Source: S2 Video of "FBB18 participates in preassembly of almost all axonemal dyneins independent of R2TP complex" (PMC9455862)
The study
The authors study FBB18, the counterpart of human CFAP298, a gene mutated in some patients with the motile cilia disease primary ciliary dyskinesia. They work in Chlamydomonas reinhardtii, a single-celled green alga whose wild-type cells carry two cilia about 12 µm long, and compare wild-type cells, an insertional fbb18-1 mutant, and mutant cells given back full-length or shortened versions of the gene.

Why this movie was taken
It is one of three motility movies; the other two show wild-type cells and fbb18-1 cells expressing full-length FBB18. Here fbb18-1 cells express HA-tagged FBB18Δ252–277, which lacks the last 26 residues and is meant to mimic a truncating variant found in a patient. Live cells, phase-contrast optics, 40x objective, greyscale, single panel, no fluorescent marker. Captured at 400 frames per second (2.5 ms between captured frames) and played at 10 frames per second, so slowed 40-fold. No clock or scale bar is visible in the frames supplied.

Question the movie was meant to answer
How do the cilia and the cell move when FBB18 lacks its C-terminal end?

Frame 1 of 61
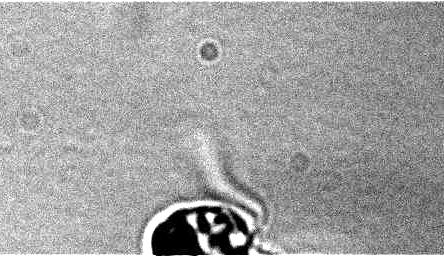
This is a single *Chlamydomonas* cell, whose two cilia normally emerge from the anterior pole and pull it forward in a breaststroke. In each cilium, outer and inner dynein arms slide neighbouring doublet microtubules past one another. Structural links turn that sliding into bends, and switching which doublets are active alternates the power and recovery strokes. Wild-type cells beat at roughly 50–60 Hz, so one cycle would span about seven or eight captured frames. Work on CFAP298 in other organisms links it to assembly of dynein arms in the cytoplasm before they enter the cilium. The test here is whether FBB18 without its last 26 residues still supplies enough working motors.

One cilium is clearly visible, bending sharply near its base at the anterior pole, running back along the cell's flank and curving outward toward its tip. It is at least about as long as the visible cell body is wide, so this cell has built a substantial axoneme. Its swept-back shape would fit the end of a power stroke or the start of recovery, but a stalled cilium could hold the same pose. A short stub beside the pole is probably the base of the second cilium, mostly cropped out.

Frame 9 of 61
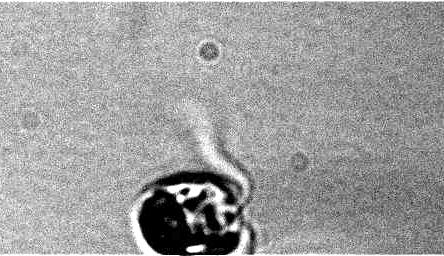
The truncated FBB18 supports a complete ciliary beat: within about eight captured frames the cilium passes through recovery and power strokes and returns to nearly its starting shape. That is about 20 ms, or roughly 50 Hz from one cycle, close to usual published wild-type rates. It is slower, though, than in the paper's own wild-type movie on the same stated clock, where a beat takes only about five frames. Mutants lacking outer dynein arms typically beat at less than half the wild-type rate, so this cell probably has many working outer arms, though perhaps not a full set.

In recovery, the basal part extends forward while the bend travels outward and the distal part folds back. By frame 6 only the outer part is hooked, and by frame 8 the cilium has swept back from its base. The second cilium's base also points forward, then curls back along the opposite side, consistent with a synchronous breaststroke. The cell backs up during recovery and moves forward during the power stroke while nearby particles barely move, so these forces move the body. The first note's stalled-cilium alternative is ruled out.

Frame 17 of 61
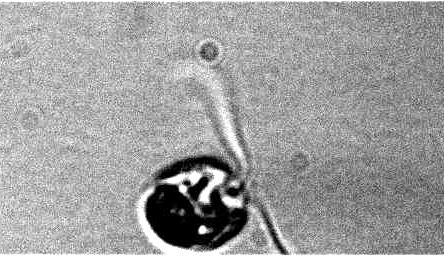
Both cilia have gone through another recovery stroke and are now in a power stroke, so the truncated FBB18 supports repeated, paired beating. The fully visible cilium first folded back along the flank, then its basal part extended forward as the bend travelled outward. It reached a side-on, nearly straight pose with a hooked tip by frame 16 and is now sweeping backward. The second cilium unfolded forward and then swung to the opposite side over the same frames, strengthening the case for a breaststroke. The body again slipped back in recovery and advanced as the power stroke took hold.

The deep fold and outward-travelling bend suggest that inner dynein arms also work, since in other mutants their loss reduces bend amplitude. The earlier 50 Hz now looks slightly high: eight frames on, the cilium has not regained its frame 9 shape, and the hooked-tip poses at about frames 7 and 16 suggest about nine frames (22 ms, or 44 Hz). That is still faster than typical outer-arm mutants.

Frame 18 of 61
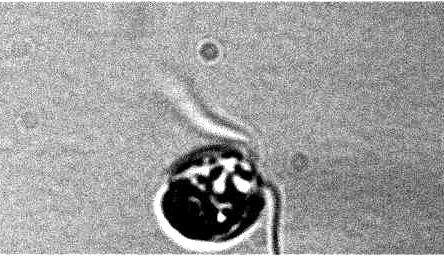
Both cilia drive through the late power stroke together: in 2.5 ms the fully visible one swings back by roughly 45° at its base to lie over the cell's flank, while the second turns from angled forward to hugging the opposite side. Each is now sharply bent where it leaves the anterior pole, consistent with dyneins driving strong doublet sliding in the basal region. The outer half of the visible cilium still curves outward, probably because viscous drag delays it.

The body jumps forward along its anterior axis by almost a fifth of its width while nearby particles stay put, with little turning, so the two strokes deliver roughly balanced thrust.

The visible cilium has regained the swept-back pose described in frames 1 and 9, so this cycle also took about nine frames (22.5 ms, or 44 Hz), within one-frame uncertainty. The truncated protein's beat is therefore modestly below the usual published wild-type range.

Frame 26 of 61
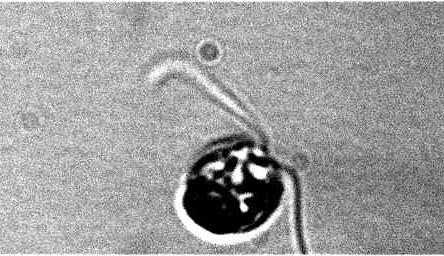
The cell completes nearly one more full breaststroke and keeps a net forward gain. Both cilia reverse at frames 18–19, fold deeply by frame 21 and push their basal parts forward through frames 22–23 while the bends travel outward. They then open into the power stroke by frame 25. This orderly bend travel suggests that dynein activity still switches between doublet groups with the truncated FBB18 present.

The second cilium leads slightly: in frame 23 it is already turning back while the fully visible one is still folded, and by frame 26 it is swept farther. Pairing is therefore close but not exact, although cell tilt could exaggerate the lag.

The body slips back slightly in recovery, then surges as the power stroke builds, ending about a fifth of its width ahead of frame 18. Because frame 26 falls just short of frame 18's pose, the cycle lasts slightly more than eight frames, supporting about 44–50 Hz.

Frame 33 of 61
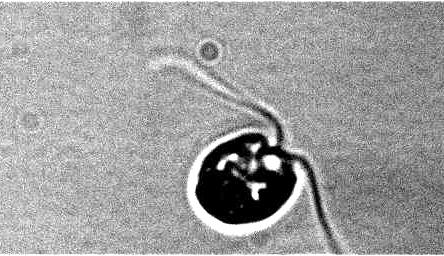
Both cilia complete about one more breaststroke, so the truncated FBB18 continues to sustain cycle after cycle. They finish the power stroke at frame 27, then by frames 28–29 push their basal parts forward while the folds travel outward. By frame 31 both are unfolded and sweeping back again. The second cilium's earlier lead has largely closed by frame 33, when both are well into the power stroke. This suggests a small beat-to-beat variation in phase rather than a lasting loss of coupling.

The pair returns close to its frame 26 pose after about seven frames (17.5 ms, or 57 Hz), raising the estimate into the wild-type range. However, the large swing and surge at frame 33, after little change from 31 to 32, could reflect uneven frame timing, so about 50 Hz is also plausible; the one-frame jump at 18 deserves the same caution.

The body slips back during recovery through frame 29, then regains that distance and advances, ending roughly an eighth of its width ahead of frame 26.

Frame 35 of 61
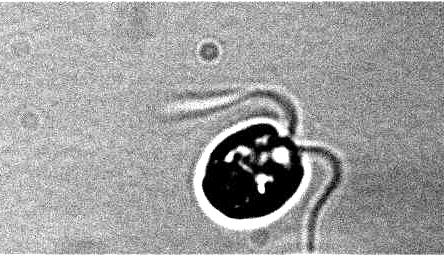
Both cilia finish the power stroke and reverse together, so the transition from one half of the beat to the other remains intact and paired with the truncated FBB18. At frame 34 they are still swinging back toward the body. By frame 35 the base of each has turned forward again, and a tight bend has formed near the anterior pole while the outer part still swings in along the flank. This base-first reversal fits dynein activity switching between doublet groups near the base, with the distal axoneme following as the bend travels outward.

The body advances roughly an eighth of its width, split almost evenly between the two intervals. Because a cell this small cannot coast, the second step was probably made by the last of the power stroke, before the reversal seen at frame 35.

Both cilia reach this early recovery seven to eight frames after their previous reversal at frames 27–28, supporting about 50 Hz. The large change from 34 to 35 keeps uneven frame timing a concern.

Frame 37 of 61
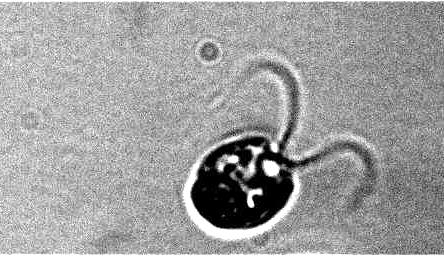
Both cilia go through the main part of the recovery stroke together. The fold that was close to the anterior pole travels outward to roughly mid-length, leaving the basal half of each cilium extended forward and the outer half trailing behind. This suggests that dyneins with the truncated FBB18 present still propagate a bend along much of the axoneme in both cilia. Folding back the outer half probably reduces the backward push of recovery, but does not remove it: the body slips back along its axis by about a seventh of its width, while the nearby particle stays put.

The outer part of the more extended cilium fades from view, probably because it leaves the focal plane, which would fit a beat that is not completely flat.

Little changes from frame 35 to 36, and almost all of the unfolding and slip comes by frame 37. That further supports uneven frame timing, so single-step speeds are unreliable and 50 Hz remains approximate.

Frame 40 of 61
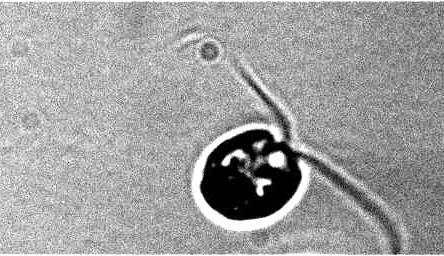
Both cilia finish recovery and enter the power stroke together. At frame 38 the fold in each moves farther toward the tip while the basal part straightens. By frame 39 only a distal hook remains and both have begun to swing backward; by frame 40 both extend almost straight, roughly at right angles to the cell's axis. This is an efficient pose for thrust, because a slender cilium meets more drag moving broadside than lengthwise. The body barely moves while the folds travel outward, then advances by about a tenth of its width as the cilia sweep, recovering most of the preceding slip.

Opened out, each cilium spans about one and a half body widths. For a typical cell 7–10 µm wide, that is probably close to the wild-type length of about 12 µm, so the truncated FBB18 seems to support both assembly and bending. One tip blurs and reverses contrast, which strengthens the suggestion that it leaves the focal plane, though cell tilt could contribute.

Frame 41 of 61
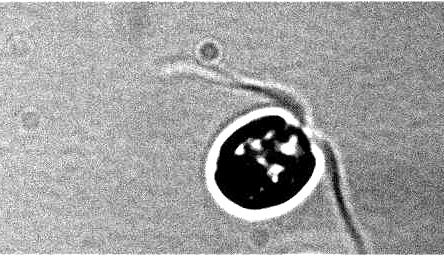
Both cilia drive through the main thrust of the power stroke. Each swings back by roughly 35° about its bend near the anterior pole while its outer part stays fairly straight. The dyneins are therefore probably bending mainly the basal region, with the rest of each axoneme swept broadside through the water. The body responds by advancing about a fifth of its width toward its anterior, with little turning. Added to the gain at frame 40, this more than recovers the preceding slip, so the two cilia still deliver nearly matched thrust.

The large step may partly reflect uneven timing, but similar surges during the power strokes at frames 18 and 33 suggest it also reflects the fastest part of the beat. Frame 33 was also well into the power stroke, so an eight-frame cycle again fits about 50 Hz.

The fully visible cilium sweeps past a particle without shifting it, so that particle is probably stuck to the glass or at another depth. Its tip remains blurred, consistent with a slightly non-planar beat or a tilted cell.

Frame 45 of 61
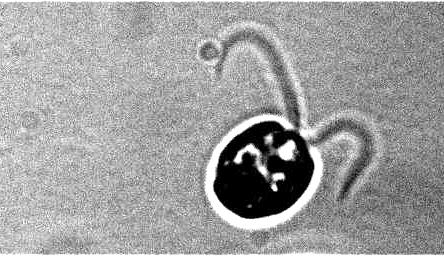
The cell ends its power stroke and moves well into the next recovery in both cilia, so bends still start and travel with truncated FBB18. By frame 42 both cilia have swept farther back and the body has edged forward. By frame 43 both bases have reversed, and through frame 45 the folds move outward while the basal parts straighten forward. The body slips back by about a tenth of its width, less than it gained during the thrust.

The fully visible cilium leads from the reversal onward: at frame 43 its fold is already well clear of the base while the second's is still close to it, and by frame 45 its fold is roughly two-thirds of the way along, against about halfway in the second. This reverses the lead seen at frames 23–26, so the pair's phase varies from beat to beat. Similar folds at frames 37–38 again fit about 50–57 Hz.

Between frames 42 and 43 the body also turns by about 10° toward the visible cilium's side, and its internal bright structures rearrange together, probably because it tilts or rolls slightly at the same time. The formerly blurred tip also sharpens, so changing cell orientation may contribute to the apparent non-planar beat.

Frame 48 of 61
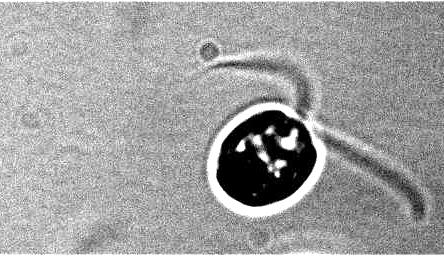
The two cilia break step, because the visible cilium is now cycling faster. At frame 46 it starts its power stroke with only a distal hook left, while the second is still folded about halfway along in recovery. By frame 47 the visible cilium has swept back straight and the second is just unfolding with a tip bend. By frame 48 the visible cilium has already reversed, with a bend near the anterior pole and its base pushing forward, whereas the second lies almost straight, midway through its power stroke. The lead has thus grown from a small fraction of a beat to a large part of one within three frames. The visible cilium reverses only five to six frames (about 14 ms, or roughly 70 Hz) after its last reversal at frames 42–43, while the second's pose resembles frame 40, eight frames (20 ms) back.

The body barely moves to frame 46, then advances about an eighth of its width in two similar steps, its path leaning toward the visible cilium's side. It also turns about 10–15° toward the second cilium's side as the visible one sweeps alone, then starts to turn back at frame 48, as expected when the two strokes no longer balance. The internal structures at frame 47 regain their frame 41–42 arrangement, so much of the earlier tilt was a reversible rock rather than steady rolling.

The second cilium also spans roughly one and a half body widths, supporting near-normal length in both.

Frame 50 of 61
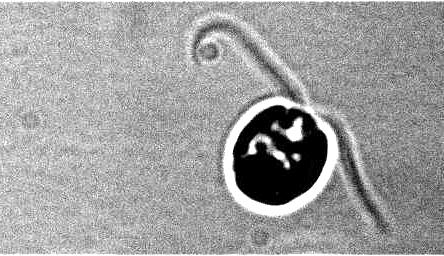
The two cilia are now about half a cycle apart. The fully visible one pushes its bend from near mid-length at frame 49 out to a distal hook as its basal part straightens, reaching the start of a power stroke by frame 50. The second is meanwhile finishing its own power stroke, swinging from broadside toward the cell's flank. Each cilium's recovery thus coincides with the other's thrust.

The body shifts by about a seventh of its width, away from the visible cilium's side, and turns roughly 10–20° toward it. This fits thrust coming mainly from the second cilium.

Wild-type *Chlamydomonas* also show brief phase slips, in which one cilium switches for a few beats to a faster beat with a smaller envelope (PMC3973360), so this need not reflect the truncated FBB18. Bend travel itself remains intact. The hooked tip passes close to the fixed particle, so physical interference is possible, though the offset began earlier.

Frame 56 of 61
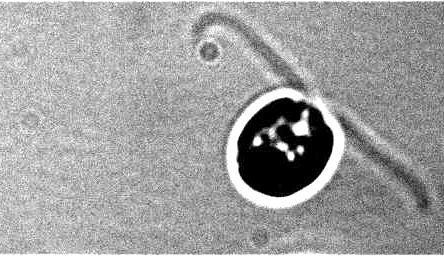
The two cilia alternate for most of this interval, then move back toward a shared rhythm. As the visible cilium finishes its power stroke at frames 52–53, the second is already folded in recovery. By frames 54–55 the roles reverse: the visible one is folded while the second opens with a distal hook. By frame 56 both are in the power stroke, with the second still ahead.

The visible cilium regains almost its frame 50 pose in six frames (15 ms, roughly 67 Hz), whereas the second falls short of a cycle. This suggests the visible cilium ran faster, slipping almost one beat ahead. In wild-type slips, the trans cilium typically speeds up this way, but I cannot identify it here without a clear eyespot.

The body turns about 20° toward the second cilium's side during the visible one's stroke, then rocks back as the second sweeps, gaining under a tenth of its width. Alternating strokes thus spend thrust on rocking, although both axonemes still bend normally. Motion comes in alternate-frame jumps, so timing remains approximate.

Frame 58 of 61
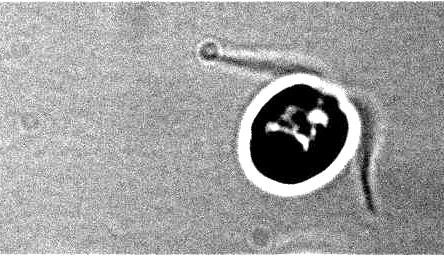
The two cilia are back in a nearly matched breaststroke, so the phase slip ended after about one extra beat by the visible cilium. Both sweep backward together through the power stroke, each by roughly 30–40°, to nearly mirror-image poses about the anterior pole. The second keeps at most a small lead, lying closer along its flank. Such rapid relocking also follows slips in wild-type cells, where fibres linking the basal bodies are thought to help couple the cilia. The coupling therefore probably still works with the truncated FBB18.

With the strokes aligned again, the body advances by about a fifth of its width along its anterior axis with little turning, replacing the rocking of the alternating phase. Most of the sweep and advance comes from frame 57 to 58, another uneven step.

The visible cilium's tip now overlaps the particle, which does not move. Its hook may have straightened out or may be hidden there, and contact cannot be confirmed.

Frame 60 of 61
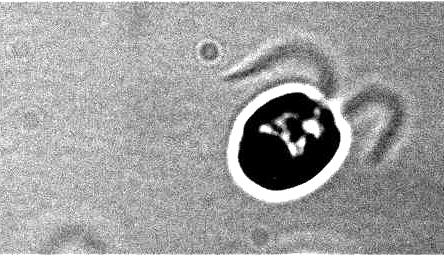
Both cilia turn from the power stroke into recovery, so the shared rhythm regained after the slip carries through the next reversal. The second cilium still leads by about one frame: at frame 59 its base is already arching forward, while the visible one is finishing its sweep against the flank. By frame 60 both bases point forward from the anterior pole, but the second's fold has reached about mid-length and the visible one's is nearer its base. Relocking is therefore close rather than exact. The second was last folded like this at frames 52–53, again fitting about 50–57 Hz.

The body slips back by about an eighth of its width as the bases push forward, less than it gained in the preceding stroke. The visible cilium's tip leaves the fixed particle freely and tapers without a hook, so it was not stuck there.

With truncated FBB18 this cell thus keeps a well-formed beat and working coupling, though one cell cannot show how typical that is.

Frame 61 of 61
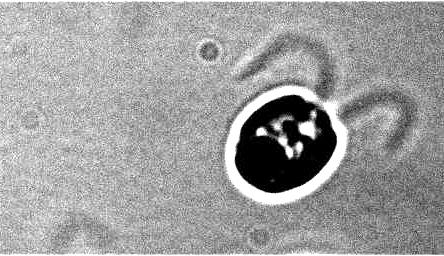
Both cilia continue the recovery stroke, with the fold in each moving farther toward the tip as its basal part pushes forward from the anterior pole. The second still leads: its fold is past mid-length and its outer part is drawing forward, while the visible cilium's fold has reached about mid-length. The small offset thus persists without growing. The body slips back by only about a twenty-fifth of its width, perhaps because much of the basal push was already over, though uneven timing could also explain it.

From the paired reversal at frames 18–19 to the second cilium's reversal at frame 59, that cilium makes about five beats in 40–41 frames, averaging near 49 Hz. This estimate depends less on uneven frame spacing than single cycles do. The visible cilium makes six beats over the same stretch because of its extra one.

For this cell, FBB18's last 26 residues therefore seem unnecessary for forming a complete, coordinated beat. They may still matter for its speed, because cilia in the paper's wild-type and full-length FBB18 movies take only about five frames per beat on the same stated clock. The movie cannot show dynein content, protein level or how far this departs from untreated fbb18-1.

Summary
*Chlamydomonas* swims by a breaststroke of two cilia. Dynein arms slide neighbouring microtubule doublets, structural links turn the sliding into bends, and alternating activity between doublet groups separates power from recovery strokes. Over about 150 ms, this cell repeats that cycle with truncated FBB18. Both cilia sweep back nearly straight in the power stroke (frames 40–41, about 98–100 ms), then fold and send the bend outward in recovery (frame 61, 150 ms). The second cilium averages near 49 Hz throughout; the visible one keeps that pace until about 103 ms, then runs near 70 Hz for three short beats. The body surges forward with each paired power stroke and slips back less in recovery, gaining roughly 1.4 body widths overall. From about 105 ms the visible cilium leads, by 118 ms (frame 48) the pair has broken step, and by 122 ms (frame 50) they are about half a cycle apart. They alternate and rock the body by 10–20° until about 135 ms. By 142 ms (frame 58) they are nearly synchronous again, after about one extra beat by the visible cilium.

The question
The movie answers partly. In this cell, FBB18 without its C-terminal end supports two long cilia with complete, coordinated power and recovery strokes and forward swimming. Frames 18–44 show the paired cycles, frames 40–41 the power stroke, and frames 60–61 recovery. Frames 46–58 show a temporary loss of synchrony and its recovery. The beat does not look fully normal in rate, however. Before the slip, the body's backward jerks recur about every 7.8 frames (about 51 Hz). In the companion movies, on the same stated clock, two wild-type cells take about 4.8 and 5.6 frames per beat (84 and 71 Hz), and a cell with full-length FBB18 about 5.3 (75 Hz). The last 26 residues therefore seem unnecessary for building and bending a cilium, but may be needed for full speed. That would fit partial loss of outer-arm dynein, which mainly sets beat frequency (PMC5349678), though dynein was not seen. One cell here, only a few control cells and no scale bar limit the claim, and temperature or cell condition could also differ. Frames alternate between short and long intervals in all three movies, so ratios are safer than absolute rates. Without untreated fbb18-1, the degree of rescue cannot be judged.

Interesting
1. *A phase slip that relocks (frames 43–58).* The visible cilium gains about one beat by running at five to six frames per beat while the second keeps to about eight. Wild-type cells slip in the same way, usually when the trans cilium shifts to a faster beat (PMC3973360), so this may be ordinary behaviour or a slight imbalance between the cilia. The short beats also suggest that these axonemes are capable of a higher rate. I am confident of the slip, not its cause. Compare slip frequency in long recordings of wild-type and both rescue strains, using the eyespot to identify the trans cilium.

2. *A possibly non-planar beat with body rocking (frames 37–53).* One tip blurs and later sharpens, and the internal structures switch between two arrangements as the body turns back and forth with the unequal strokes. That favours a reversible tilt, perhaps with some slower rolling, over a beat that simply leaves the plane. Confidence is low. Multi-plane or holographic high-speed imaging would separate these.

3. *A patient-like truncation with a well-shaped but slower beat.* Human truncations near the C-terminus disrupt dynein arm assembly (PMC12633728), so this mild picture needs explaining. The human variant may harm mainly through loss of mRNA or protein, human cilia may need the C-terminus more, or the slower rate here may be a weak form of the same defect. This is a guess. Measure beat frequency and axonemal dynein across many cells of each strain, and transcript and protein stability in patient airway cells.

